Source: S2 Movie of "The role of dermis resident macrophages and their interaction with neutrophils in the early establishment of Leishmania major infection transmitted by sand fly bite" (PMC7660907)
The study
The authors let sand flies (Phlebotomus duboscqi) carrying the parasite Leishmania major bite the ears of mice, and use flow cytometry and intravital microscopy to examine the skin cells and parasites at the bite sites.

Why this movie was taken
It follows one transmission site in the upper dermis of the ear of a living, anaesthetised LysM-GFP mouse on a C57Bl/6 background. Green: neutrophils (LysM-GFP). White/grey: dermis-resident macrophages (dermal TRMs), labelled by intravenous Manocept, which binds the mannose receptor. Red: RFP-expressing L. major (Ryan strain). Single panel with a colour key at right. Confocal z stacks (6-8 planes, 3-5 µm each) were taken about every 45 s, according to the general methods. Imaging began about 1 h after the bite; the printed clock counts from the start of imaging and runs from 0:00:00 to about 2:33:30 (h:min:s). Scale bar 100 µm. The large round dark areas are not identified by the paper or labels.

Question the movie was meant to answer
How are neutrophils, dermal macrophages and parasites distributed at a bite site, and how, if at all, do their numbers, positions and movements change over the first hours?

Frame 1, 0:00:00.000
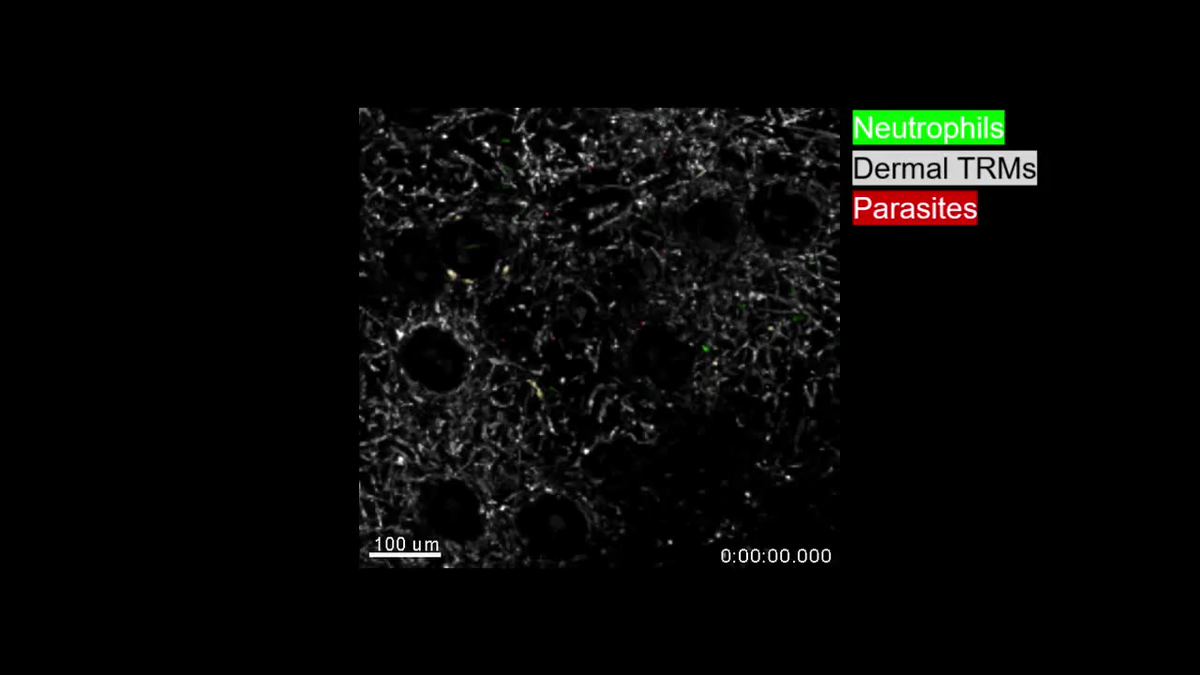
About an hour after the sand fly fed, this patch of upper dermis still looks close to resting: a dense population of resident macrophages, a handful of parasites and very few neutrophils. The macrophages, marked by Manocept bound to their mannose receptors, form a mesh of elongated, branching cells that curves around round unlabelled structures, probably hair follicles. In healthy skin such cells largely stay in place, sampling the matrix and clearing debris and microbes.

The fly lacerates skin and small vessels to feed, depositing *L. major* with saliva. In other studies, this damage draws neutrophils from the blood within an hour or so, and they engulf many parasites; resident macrophages can also take them up. The movie asks which cells gather near the parasites, and when.

Here, RFP parasites appear as a few scattered specks among the macrophages, and one bright LysM-GFP neutrophil sits beside a presumed follicle, with a few fainter ones elsewhere, so no swarm has formed. Some bodies giving signal in several channels may be autofluorescent, so I would not count them as infected cells. One region has few labelled macrophages; it could be the wound, but uneven tissue depth or poor label delivery would look similar. A single frame cannot show who is moving.

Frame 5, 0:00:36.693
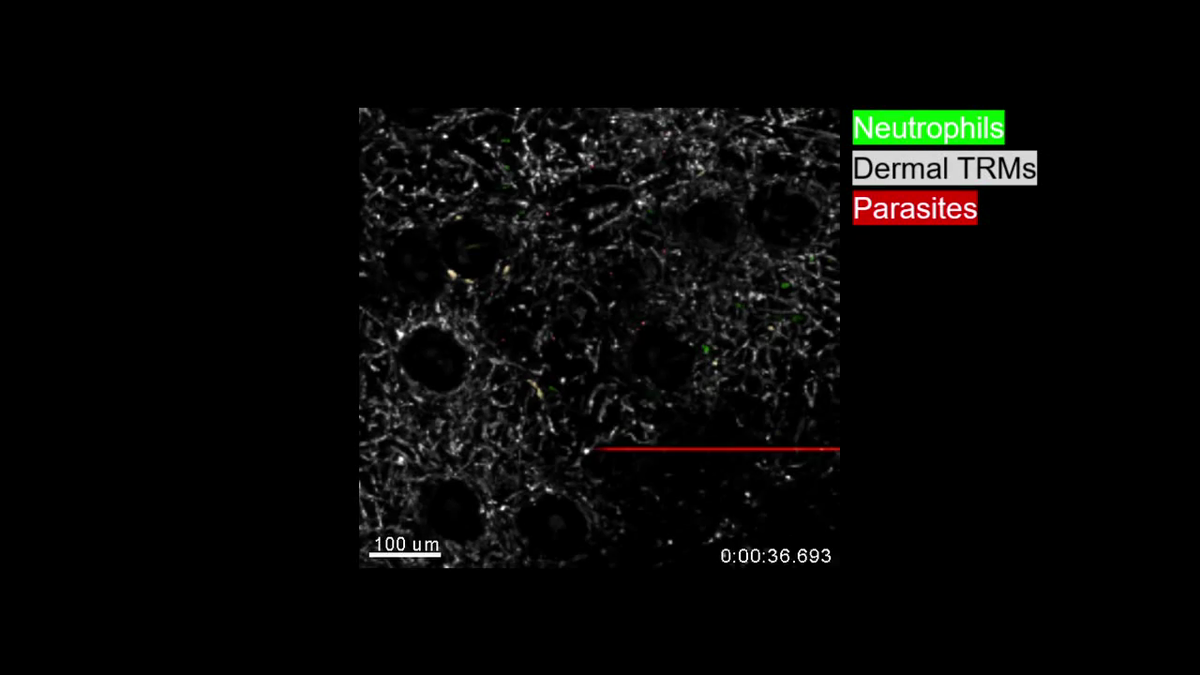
The neutrophils are the first cells here to change, while the macrophages and parasites hold still. In under 40 seconds a LysM-GFP cell has become bright within the macrophage mesh on the far side of the follicle-side neutrophil, and that neutrophil itself has gone from compact to a more irregular, lobed outline. Such reshaping fits an actin-driven crawling cell pushing out a new front, though one step cannot show its direction.

A very faint LysM-GFP signal lay about 15 µm from the new cell's position at the start, so it may be the same neutrophil crawling up or down into the imaged depth; arrival through a vessel is also possible, and no vessel is labelled to decide. The macrophage branches overlay their earlier positions, and the RFP specks have stayed in place, with no neutrophil visibly converging on them.

The straight streak in the parasite channel is a scan or detector artefact, not parasites.

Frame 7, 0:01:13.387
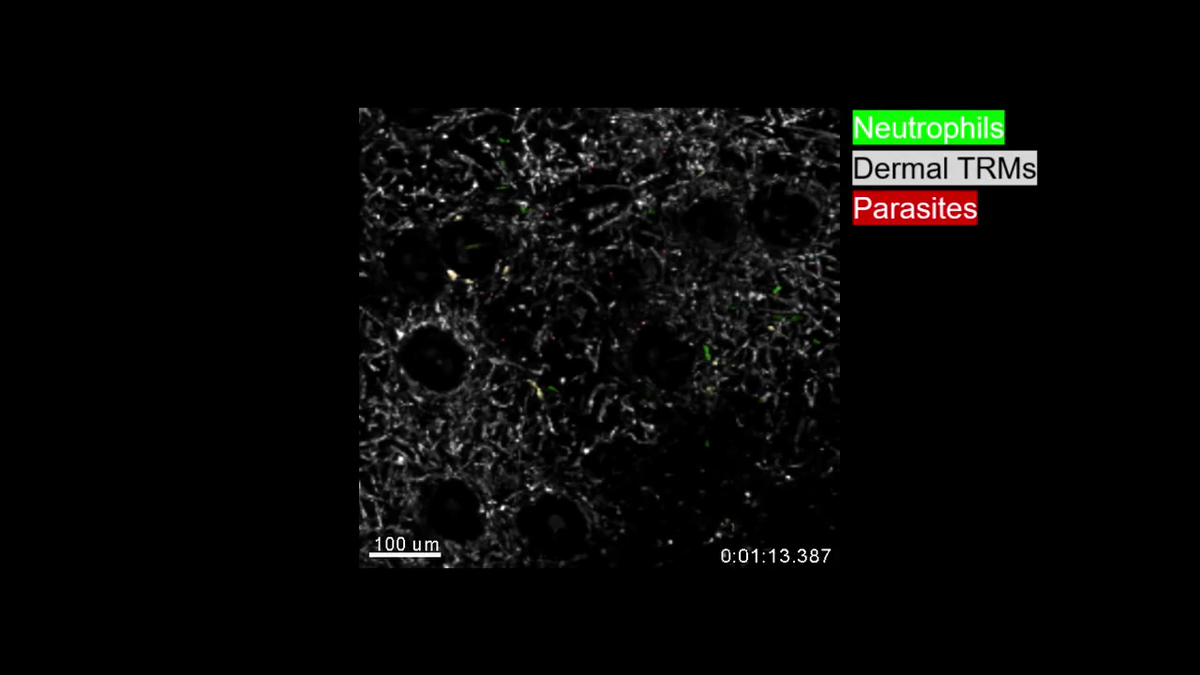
More neutrophils are now visible and active, while the resident macrophages hold their places. The LysM-GFP cell beside the presumed follicle has stretched from a lobed body to about 20-25 µm long, with its centre shifted only about 5 µm. The cell that brightened last time has moved roughly 13 µm in 37 seconds, about 20 µm a minute, which is brisk crawling and not a cell lodged in place. Such elongated, polarised shapes suggest actin pushing the front forward while myosin pulls in the rear, though neither is labelled.

Other small neutrophils have appeared: one near the field's edge, and one in the area with few labelled macrophages. They may have crawled in from other depths or left vessels. Early recruitment is a plausible cause, but a slight focus shift could add to the count.

The parasite specks above the follicle have not moved, and neither tracked neutrophil is approaching them. This looks like scattered patrolling or early arrival, not yet a swarm.

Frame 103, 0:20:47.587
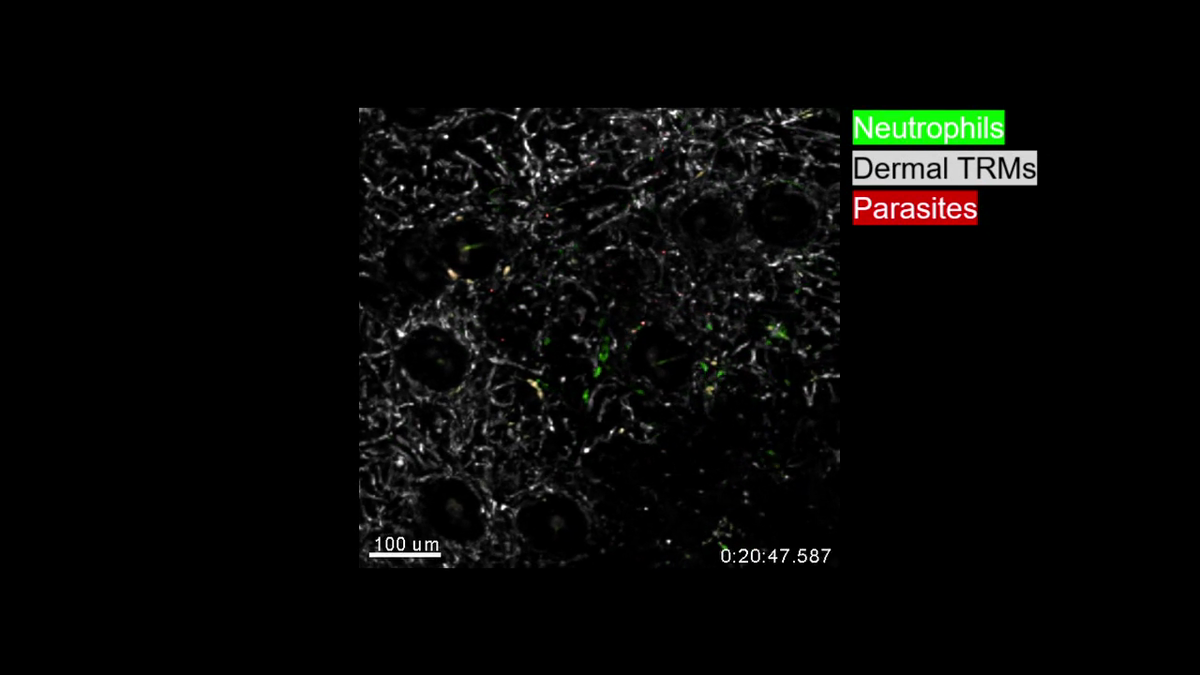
Neutrophils are now arriving faster than they leave and are gathering in separate groups, while the resident macrophages stay put. The first group forms within about 7 minutes, in the mesh beyond the central presumed follicle, around a multi-signal body, and it persists. From about 11 to 14 minutes, LysM-GFP cells build up on the follicle's opposite side, now a loose row roughly 80 µm long. Others collect near more multi-signal bodies, where the original follicle-side neutrophil has left its place.

Lingering in groups suggests local attractants. In other injuries, damaged cells and early neutrophils release signals such as LTB4 that recruit more. The row could instead trace a vessel or matrix track.

The brightest parasite speck beside the follicle remains in place, but a fainter one next to it meets a neutrophil. From about 14 to 16 minutes it gains overlapping LysM-GFP signal, and by 18 minutes the double-labelled spot has apparently moved about 15 µm, before settling beside a third speck by 21. Joint movement is what uptake and carriage by a neutrophil would produce, though engulfment is not resolved. Macrophage branches still overlay their earlier positions, showing no comparable recruitment.

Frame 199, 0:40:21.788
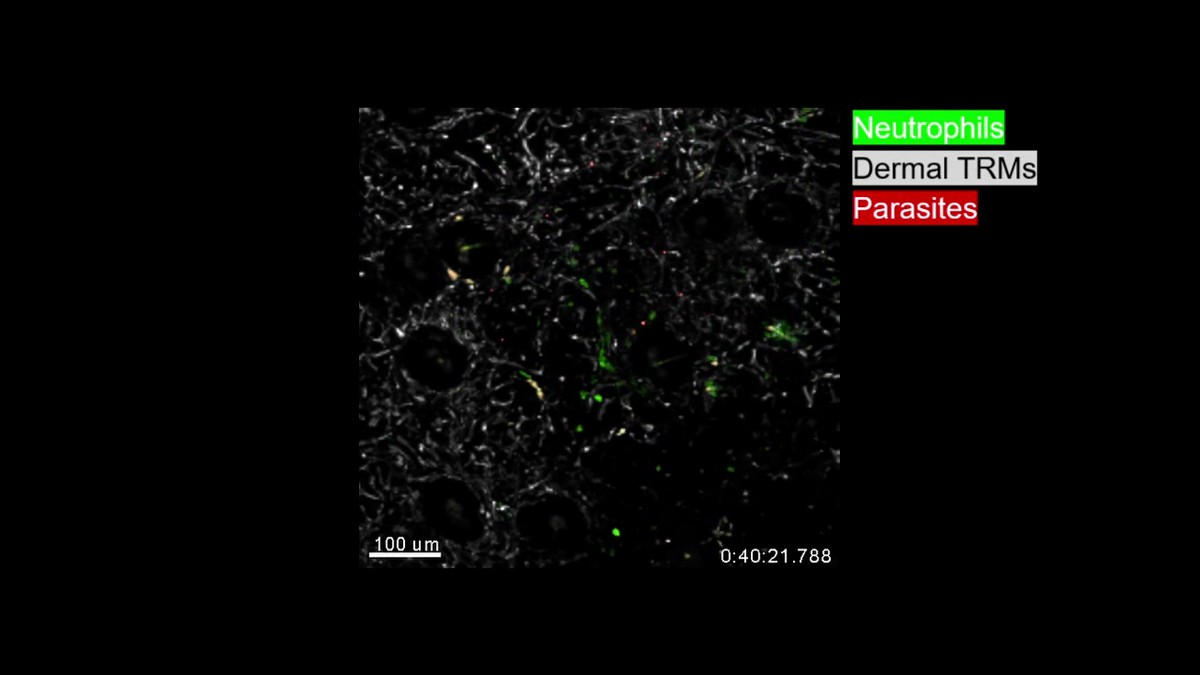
The neutrophils are now sorting into lasting groups, and some begin to spread into the macrophage-poor area. Beside the central follicle, the loose row becomes a nearly continuous strand over 100 µm long by about 27 to 34 minutes. Because it keeps the same narrow path while its cells change shape, a vessel or matrix track looks more likely, though no vessel is labelled. By 40 minutes, several compact LysM-GFP cells lie beyond its lower end; they may have left the strand or come up from other depths.

Beyond the follicle, scattered neutrophils tighten around the multi-signal bodies by about 30 minutes, then thin out, while the cluster deeper in the mesh persists and looks denser. Such different fates suggest local cues, probably from damaged tissue or early neutrophils.

Neutrophils touch the fainter parasite specks beside the follicle from about 22 to 28 minutes, lying along them as stretched cells. The two specks now read as one spot that keeps weak LysM-GFP overlap, so a neutrophil may hold it, but it does not travel. The brightest speck stays put, with one neutrophil about 15 µm away at 40 minutes. The macrophage mesh keeps its layout; its label fades by nearly 30% across the whole field, which fits bleaching better than loss of cells.

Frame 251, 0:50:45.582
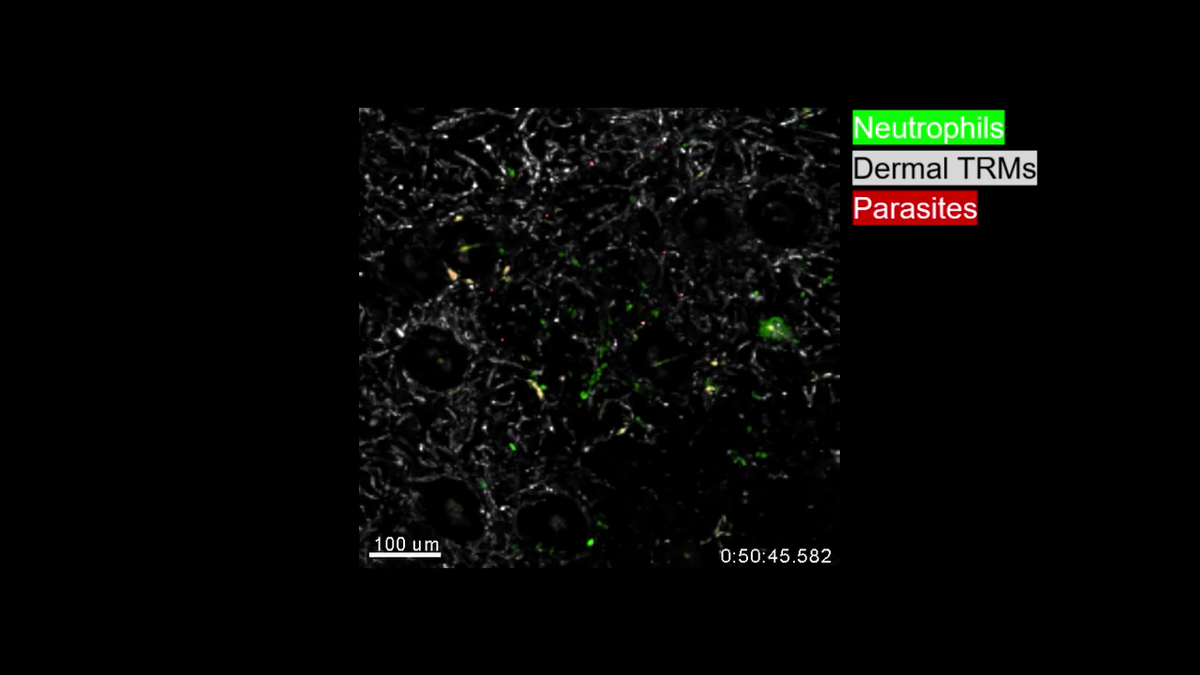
The neutrophils are moving from a few tight groups into the wider dermis, while one cluster keeps growing. By about 44 to 45 minutes the strand beside the central follicle forks at its lower end around curved macrophage processes, then breaks into separate rounded cells by 50 minutes. A branching path fits a vessel or matrix track, and the break-up probably means cells are leaving it, perhaps crossing a vessel wall. More single LysM-GFP cells now lie around it, and others have appeared in distant mesh.

The cluster deeper in the mesh becomes a compact mass about 40 µm across, centred on its multi-signal body. Such sustained growth suggests self-amplifying recruitment, as LTB4 relay does in other injuries. A second, looser group forms in the macrophage-poor area from about 47 minutes.

The brightest parasite speck beside the follicle stays put while neutrophils pass within 10 to 20 µm. The fainter spot next to it is visited more closely: from about 46 minutes LysM-GFP signal runs along it, and by 51 minutes part of its RFP signal overlaps a neutrophil a few micrometres from the old position. This may be uptake or only contact. The other specks and the macrophage mesh hold their positions.

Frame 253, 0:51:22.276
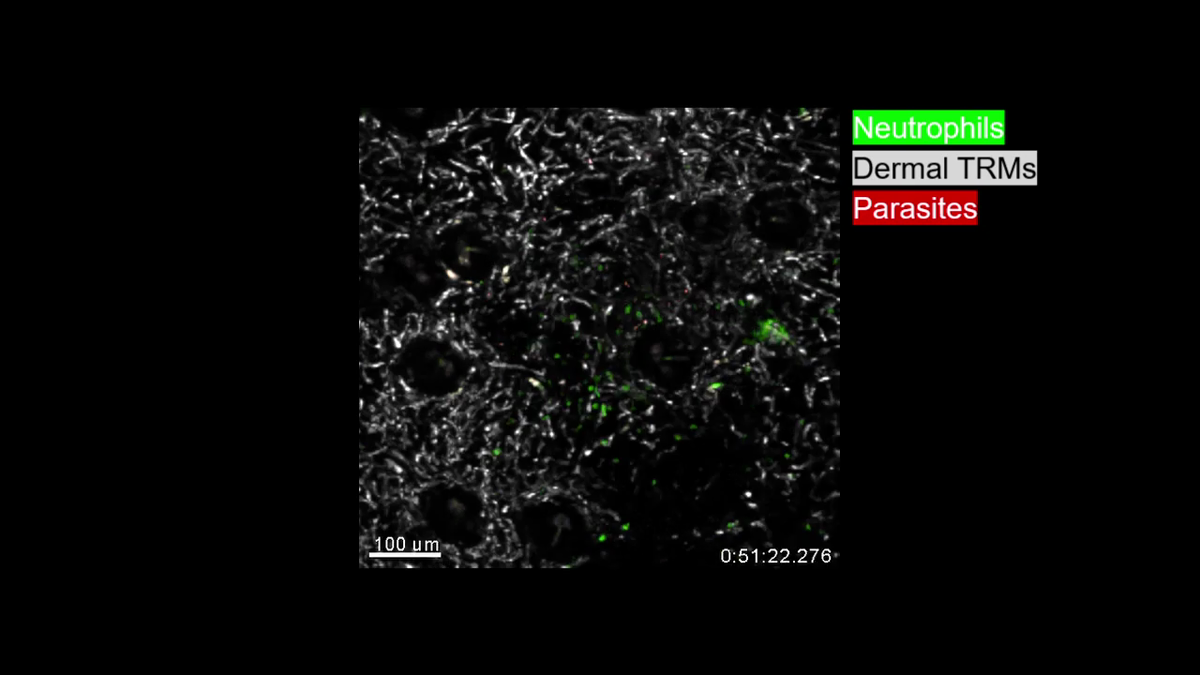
The sudden brightening of the macrophage mesh is almost certainly not a response of the cells. Recruitment or mannose-receptor upregulation could not double the signal across the whole field in 37 seconds. The mesh pattern itself changes at the same step and several multi-signal bodies dim, which points to imaging restarted at a different depth and setting, perhaps after a pause the clock does not show. Large landmarks, known macrophage processes and the RFP specks near the follicles keep their relative positions to within several micrometres, so the resident cells and parasites have probably stayed put. More processes now show at the edge of the macrophage-poor area, so part of that gap probably reflected depth or weak signal, though its core remains sparse.

The neutrophils remain dispersed. Beside the central follicle, separate rounded and short elongated LysM-GFP cells now lie where the strand was, and others lie singly in the sparse area. The strand's cells may have left a shared path, or the path may simply lie outside the new depth. The change prevents matching individuals or counting new arrivals. The deeper cluster persists but looks looser, which need not mean its cells are leaving. No neutrophils visibly gather on the parasites.

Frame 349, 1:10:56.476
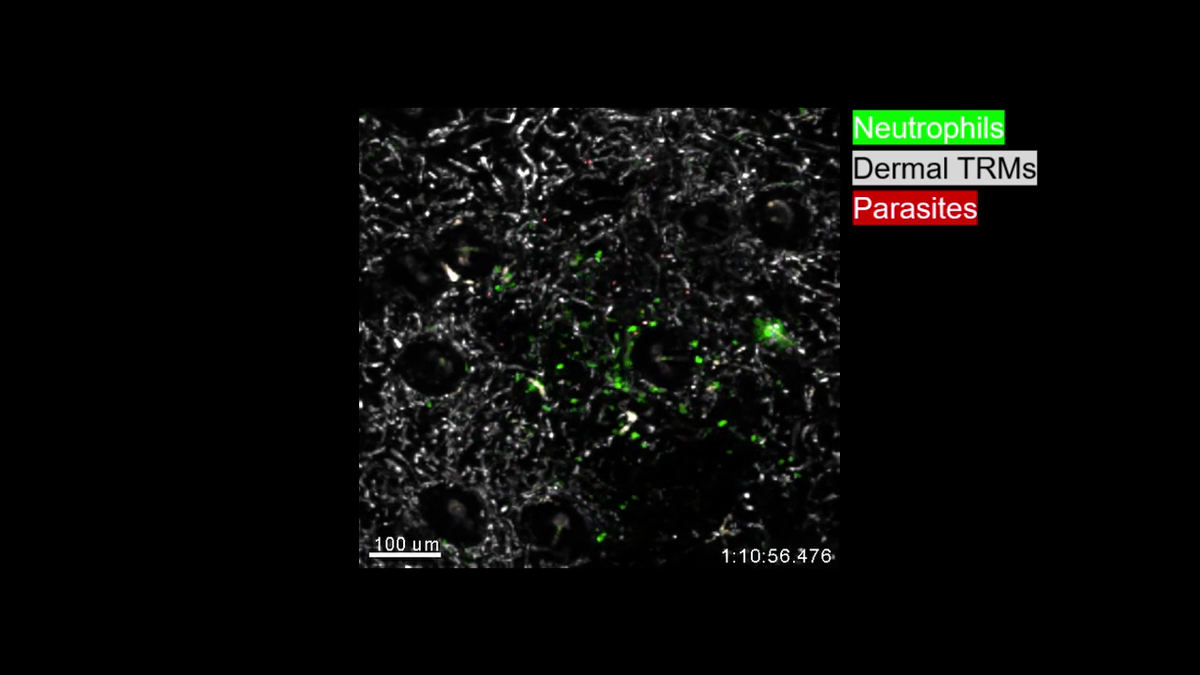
The neutrophils are still increasing, and they now seem to visit local sites in turn instead of feeding one swarm. LysM-GFP cells gather in the mesh outside the central follicle at about 57 to 61 minutes, then around multi-signal bodies on its opposite side near 64 minutes, and both groups later loosen. Short-lived local signals could cause this, while the deeper cluster persists and enlarges, probably through a stronger or self-renewing cue.

From about 55 minutes, neutrophils also come right up to the bright RFP specks beside the follicle, and by 67 minutes several curve around them. This is the closest association yet, but the specks stay in place and uptake is not resolved.

By 69 to 71 minutes neutrophils line the follicle's own wall next to these specks. This line lies about 30 µm closer to the follicle than the earlier strand, so it is a new gathering place and not the old path refilled; the wall may guide them, or cues near the parasites may hold them. At the sparse area's edge, a multi-signal body that had been a small spot is touched by neutrophils near 57 minutes and gains a larger, brighter part from about 63. It may be dying or damaged cells, or debris entering the imaged depth. The macrophages keep their layout.

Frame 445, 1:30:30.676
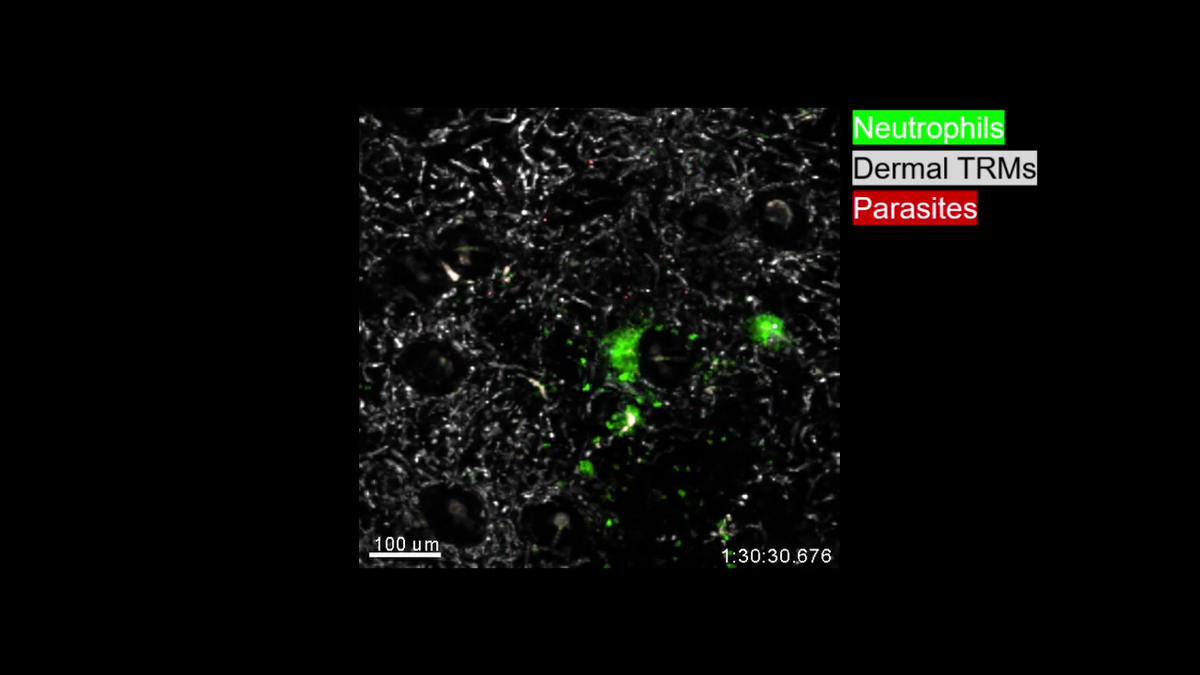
The neutrophils have moved from short-lived visits to true swarming, with the main swarm beside the central follicle, and they now move parasites with them. From about 73 minutes, LysM-GFP cells thicken along the follicle wall, fuse visually into a wedge by 77, and by 90 form a mass about 50 by 80 µm. Many cells are probably packed in the matrix.

The brightest RFP speck, fixed until now, is overlapped by a neutrophil at about 75 minutes and then travels about 45 µm into the swarm by 83. It covers the first 30 µm in some 3 minutes, a crawling pace, and keeps its LysM-GFP overlap, so a neutrophil has probably engulfed or towed it. Its neighbour 15 µm away does not move, which argues against tissue drift. Parasites may help sustain this swarm.

A second swarm builds around the multi-signal body at the sparse area's edge, fastest after 87 minutes, and a small cluster starts nearby. Meanwhile neutrophils thin out around bodies farther away, suggesting stronger cues, perhaps LTB4 from swarming cells, now outcompete weaker ones. The deeper cluster also grows. The macrophages keep their layout and do not visibly converge to enclose the damage, as resident macrophages do around tiny lesions in the mouse peritoneal lining (PMC11493610).

